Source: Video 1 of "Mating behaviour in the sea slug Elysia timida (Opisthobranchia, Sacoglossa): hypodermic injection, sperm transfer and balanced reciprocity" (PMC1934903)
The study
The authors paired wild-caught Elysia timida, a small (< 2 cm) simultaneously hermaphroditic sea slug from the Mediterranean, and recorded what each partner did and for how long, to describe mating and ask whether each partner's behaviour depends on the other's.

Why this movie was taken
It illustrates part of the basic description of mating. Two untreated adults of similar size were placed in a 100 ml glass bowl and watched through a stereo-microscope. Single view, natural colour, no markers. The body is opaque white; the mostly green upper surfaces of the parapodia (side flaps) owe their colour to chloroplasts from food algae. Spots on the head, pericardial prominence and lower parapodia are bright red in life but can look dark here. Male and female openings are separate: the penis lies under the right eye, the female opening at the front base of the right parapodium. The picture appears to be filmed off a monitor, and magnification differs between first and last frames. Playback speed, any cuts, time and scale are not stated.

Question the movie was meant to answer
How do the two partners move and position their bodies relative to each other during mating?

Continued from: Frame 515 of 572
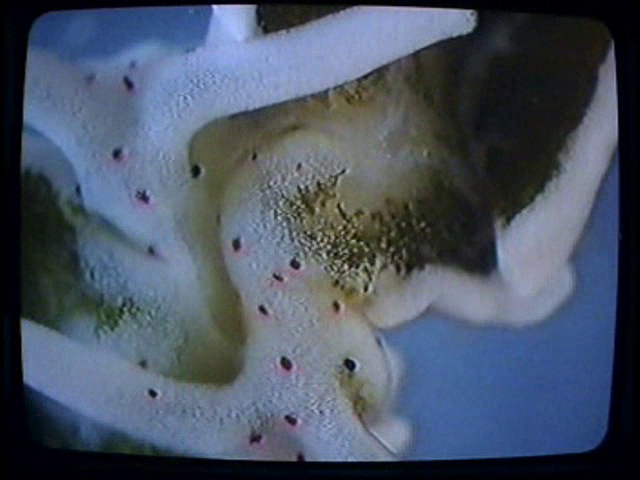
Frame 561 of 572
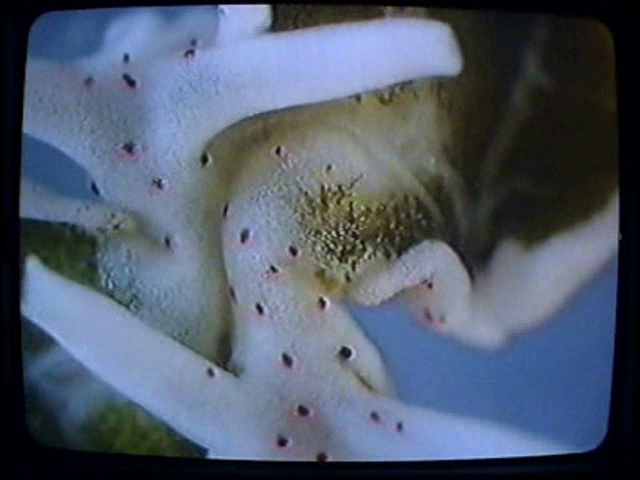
The upper slug now opens its left parapodium while the pair stays right side to right side. The rim swings widely outward, mostly early, as its front edge buckles into an arch that shows red-spotted outer skin. Muscle relaxation or active spreading could do this; Elysia timida is known to open and close its parapodia to regulate light (PMC3898781), so the cause need not be sexual. The flatter inner face reveals pale branching lines, probably the dorsal vessels that in Elysia fan out from the pericardial region.

The lower slug's right rhinophore first swings away from that flap, then back across it, shortening and blunting at the tip. The flap stays open, which weakens my guess that lost touch opened it.

The upper slug's neck partly rolls back, bringing spots on its right margin into view, so the earlier roll was not a lasting genital presentation. Its head front swings left, partly back, then left again, ending about 10° further leftward, and its right rhinophore late on reverses about 10° toward the partner's head. The groove between the necks narrows further. I see no everted penis or sperm transfer.

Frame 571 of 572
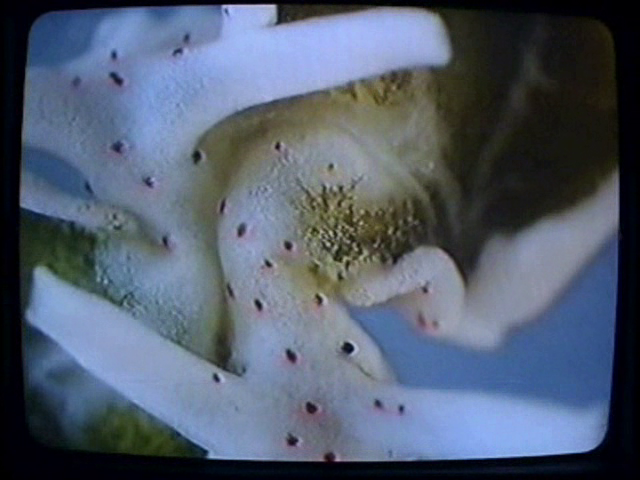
The two slugs hold their right-side-to-right-side alignment and slowly pivot leftward together. Both heads turn by only about 2–3°, with the spots near each head front moving in opposite directions while those nearer the contact barely shift. This fits bending of the necks by left-sided body-wall muscle better than crawling. Turning together suggests coordination by touch, though a push from one partner could also be passed to the other.

The right rhinophores end rotated by about the same amount as their heads, so they are probably mostly carried. The lower slug's uncovers more of the green, probably chloroplast-bearing branches on its partner's back, and the partner's left parapodium stays open.

The lower slug's right eye and its partner's head spots move apart by 2–3%, but spots within each head spread by about as much, so this is probably magnification or tilt and the heads neither part nor press closer. A dark rim grows clearer at the base of the upper slug's right rhinophore, where its right eye rolled out of sight, so its neck may still be unrolling. The movie thus supports circling, head contact and sustained right-sided positioning with active rhinophores, but I see no everted penis or sperm transfer.

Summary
Mating in *Elysia timida* requires two soft-bodied hermaphrodites to align right-sided genital openings, probably using ciliary gliding, neck bending and touch or chemical sensing by the rhinophores. Playback speed is unknown, so times are frame numbers. At frame 1 the slugs touched only parapodium to parapodium. By 49–81 both were turning the same way, and the lower slug probed its partner with a rhinophore and the front of its head. Their heads overlapped at 153. By 225 the upper slug had slid past to lie right side to right side. They then refined this position: by 329 the upper slug had turned its head about 11° into its partner, bringing its front about a quarter nearer the expected female opening; it advanced and drew back by 369, and both heads pressed closer at 397. After a probable cut before 399, the same alignment was present. By 437 the lower slug had bent inward, and a pale ridge below its right eye then touched the partner's head until about 455. Both heads then pivoted slowly leftward while the groove between the necks narrowed (493–561). The upper slug swept its right rhinophore off its own neck and across its partner (479–515), then opened its left parapodium (by 561). No everted penis or sperm transfer was identifiable.

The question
The movie answers this partly. The partners circle in the same direction, bring their heads together, slide past each other and settle antiparallel, right side to right side (frames 1, 49, 153, 225, 285). Each head then lies along the other's right flank, near the expected female opening. They stay close but not still: heads advance and withdraw, necks bend and pivot, and rhinophores sweep over the partner (329, 369, 397, 437, 479, 493). The positioning is clear; its sexual outcome is not, because the contact zone is largely hidden and the pale ridge could be skin or genital tissue. The probable cut, changing magnification and unknown speed prevent reliable durations. One pair cannot show how typical the sequence is, and following movements do not prove that one partner's behaviour depends on the other's.

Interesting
First, both heads pivot leftward, sometimes in step (473, 571), which could mean touch-based coordination that tightens alignment. I am fairly sure of the turning, but unsure of coordination, since one body may push the other. Tracking head angles in many pairs and measuring lags, with turning by single slugs and contact with an inert model as controls, would test this.

Second, rhinophores keep sweeping after alignment, sometimes independently of the head (493–501). They may monitor the partner or clear the contact zone. Movement is clear; function is a guess. Side-view filming would separate touching from hovering, and reversible anaesthesia of the rhinophores, with sham controls, could show whether alignment suffers.

Third, the upper slug's left parapodium spreads late (515–561), exposing probable chloroplast-bearing tissue. It could be a response to its partner, simple relaxation, or light regulation, which parapodia are known to serve in this species (PMC3898781). I am sure it opened, not why. Varying light in paired and solitary slugs while scoring flap opening against partner contact would help separate these.

